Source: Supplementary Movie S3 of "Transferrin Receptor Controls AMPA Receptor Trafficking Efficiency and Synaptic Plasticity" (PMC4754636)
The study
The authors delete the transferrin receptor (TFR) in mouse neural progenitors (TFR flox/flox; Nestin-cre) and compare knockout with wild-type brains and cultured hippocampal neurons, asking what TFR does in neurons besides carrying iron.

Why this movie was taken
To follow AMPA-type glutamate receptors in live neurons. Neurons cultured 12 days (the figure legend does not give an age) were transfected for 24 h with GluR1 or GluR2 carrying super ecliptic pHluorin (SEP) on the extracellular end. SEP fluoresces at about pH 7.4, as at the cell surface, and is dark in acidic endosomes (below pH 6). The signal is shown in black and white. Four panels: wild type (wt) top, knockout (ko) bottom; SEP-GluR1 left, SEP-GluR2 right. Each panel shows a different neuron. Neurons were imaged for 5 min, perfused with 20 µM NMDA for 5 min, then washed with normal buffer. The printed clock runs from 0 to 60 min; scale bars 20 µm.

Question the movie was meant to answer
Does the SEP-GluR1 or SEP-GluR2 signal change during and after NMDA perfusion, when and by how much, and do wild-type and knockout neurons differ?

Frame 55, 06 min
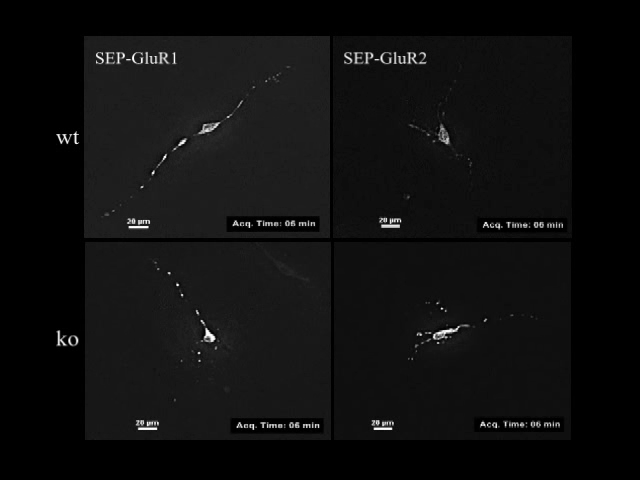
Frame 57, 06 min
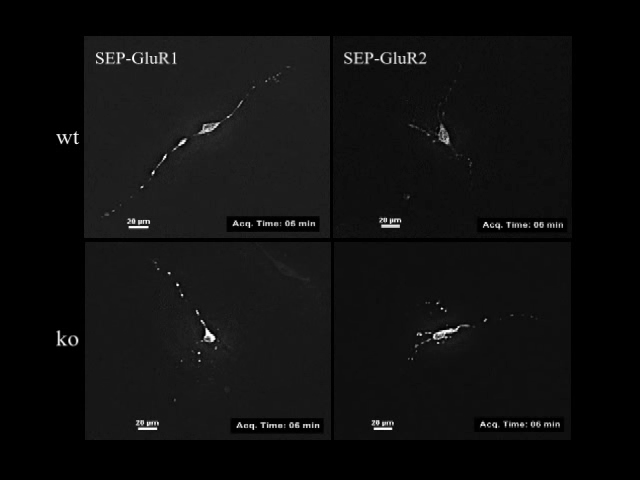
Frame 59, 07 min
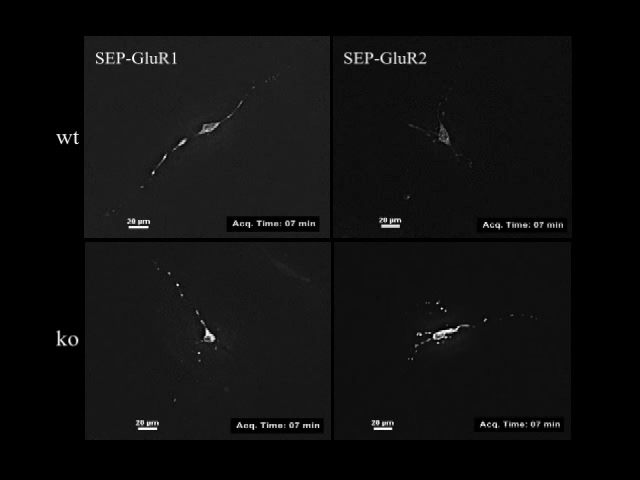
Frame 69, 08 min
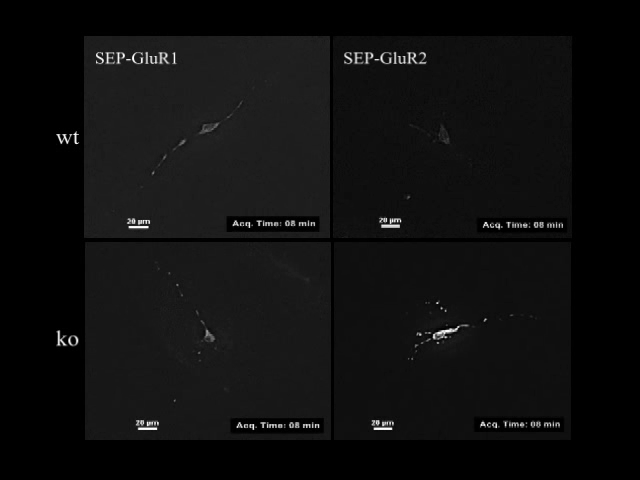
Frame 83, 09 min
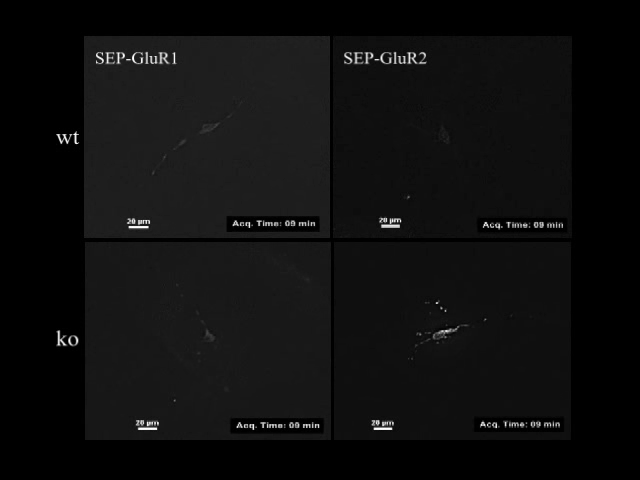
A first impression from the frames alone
The time each neuron starts to respond to NMDA orders its depth of loss and its final recovery, without reference to genotype or subunit. In the frames, wild-type SEP-GluR2 responds first (about minute 6), falls to a few percent and ends lowest (soma about 43% of baseline). Both SEP-GluR1 neurons pass half at about minute 7 and end together at about 70%. Knockout SEP-GluR2 responds last (minutes 8-9), keeps about 17% at its lowest and ends highest (about 86%). The perfusion is fixed at 5 min, so a neuron reached late would get a shorter effective NMDA dose. My inference is that dose alone, through local perfusion or NMDA receptor number, could explain much of the apparent TFR effect on GluR2. This is only four cells with one tie, so the ordering may be chance. A link between onset and lasting loss would still change how the knockout is read.

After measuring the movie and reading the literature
One late knockout neuron, no proven dose rule
In this movie of four neurons, one knockout cell answered the drug about two minutes late, lost less receptor signal and recovered most, but the paper's averages and its separate bath-treatment tests do not support the idea that late drug arrival explains the effect of the missing gene.

NMDA makes neurons pull AMPA receptors off the surface, where the fluorescent tag goes dark. The first reader proposed that when a neuron responds, rather than its genotype, orders how much it loses and regains. What would decide this, drug exposure or calcium measured in many cells, cannot be tested here.

Much of the description is right. One of the four neurons, the knockout SEP-GluR2 cell, responds about two minutes late: its neurites cross 90% at 7.57 min against 5.57-5.90 for the others. Unsaturated pixels show the same, and heavy simulated clipping delayed another cell by only 0.45 min. It keeps 12-18% at its lowest; the others keep 1-4%. Final levels follow onset in all four cells and all four masks, five of five comparable pairs; in cell bodies they are 0.49, 0.68, 0.70 and 0.88.

Three parts are weaker. Depth separates one cell from three at the floor. The wild-type GluR2 lead is shorter than one acquisition step. The two GluR1 cells begin together but end apart outside the soma (neurites 0.63 and 0.52), and recovery time does not follow onset. A correct final order with one tie has a one-in-twelve chance, and possible focus loss of up to a quarter would bring the lowest cell close to the next.

The dose explanation is not supported as a general one. Two minutes after its own onset the late cell remains at 0.30-0.33, the others at 0.08-0.21, so it is slow as well as late. In the paper's six-cell means, knockout GluR1 is shallower without delay, and knockout GluR2 is about one minute late yet ends level with wild type. With 10-15 min NMDA treatment, separate assays still show reduced knockout internalization.

Some evidence points the other way. Spots that fell later within the late cell also fell less (rho 0.97-0.99, n=5-8), and partly so in knockout GluR1 and wild-type GluR1, though brightness and position confound this. NMDA receptor blots are unquantified, and total brain-slice NR1 looks fainter in the knockout. Weak or slow drug arrival at this one cell therefore remains possible, as does slower GluR2 endocytosis.

The other movies show mouse behaviour and cannot test it. Two related studies use the same kind of assay; in passages read, neither relates onset to outcome.

What is left is a delay and shallower loss in knockout GluR2, already plotted in Figure 5C though not discussed in the passages I read, plus a four-cell ordering that may be chance.

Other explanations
Rivals 1 and 2 concern only the KO R2 cell and may coexist with the best explanation.

1. Weaker or slower NMDA exposure of KO R2: about 45% as a contributor. For: late onset, slower fall, fall ending near 11-12 min as under a common washout, late-shallow link among its spots. Against: a pure delay fails the aligned test; the paper reports unchanged NMDA receptor, although Figure S6 shows single unquantified blots in which total NR1 from KO brain slice looks fainter to my eye, neuronal NR1 similar.

2. TFR loss slows GluR2 endocytosis (authors' view): about 40% as a contributor. For: mean KO GluR2 delayed about 1 min, KO GluR1 not; bath assays agree on reduced internalization. Against: about two minutes of near-flat signal is more than slow uptake simply predicts; batch differences are possible (6 cells, 3 experiments).

3. Exposure explains the TFR effect in general: about 5%. Contradicted by GluR1 means and by 10-15 min treatments.

4. Display saturation: rejected for the KO R2 delay and for the final order (unsaturated pixels agree). It remains able to create the small WT R2 lead in the soma and the 0.70 soma tie; over-clipping WT R1 moved onset 6.01 to 6.46, minimum 0.033 to 0.055 and end 0.68 to 0.82.

5. Focus or lamp loss: may lower the WT R2 end by about 10-25%. Differential bleaching was not measured.

6. NMDA-induced intracellular acidification: may add to every trace; cannot be separated here.

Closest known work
Nearest is the source itself, PMC4754636 (opened): same cells, with delay, depth and end plotted as group means; no cell-by-cell link.

PMC4973260 (opened): nearest outside study. pHluorin-GluA2, 20 uM NMDA for 3 min; PACSIN1 knockdown changes amplitude and recovery. Same assay and measures; differs in gene, mCherry normalisation and a cytosolic pHluorin control; no onset-outcome relation in passages read.

PMC3160366 (opened): SEP-GluA2, 50 uM NMDA for 3 min; shaft loss within 1 min, maximal at 6 min, puncta heterogeneous with some unresponsive. Same reporter and variability; onset not related to recovery.

PMC3761605 (Rathje et al., pHluorin-GluA2 reports NMDA-induced acidification): could not be opened, known by title only.

PMC11194458 (search abstract only): SEP signal variability from overexpression.

Left as new: only an untested four-cell coincidence of onset with final level; other searches found nothing closer, which is not proof of absence.

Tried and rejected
My first draft said the final order failed outside the soma and called it partly a saturation artefact; the pair count shows it holds in all four masks, so that was withdrawn. Fixed masks and a bounded search on the drifting panel gave a false late collapse; corrected in a check. A first script failed on a library argument. KO R2 neurite minimum first read 0.27 because non-responding puncta were included; removing them gave 0.12. Exponential fits (KO R2 soma tau 2.0 v 0.8-1.4 min) agree in direction, but delay, tau and plateau are entangled. Thresholded small-box sums bias dim signal; used only to show the unresponsive puncta.

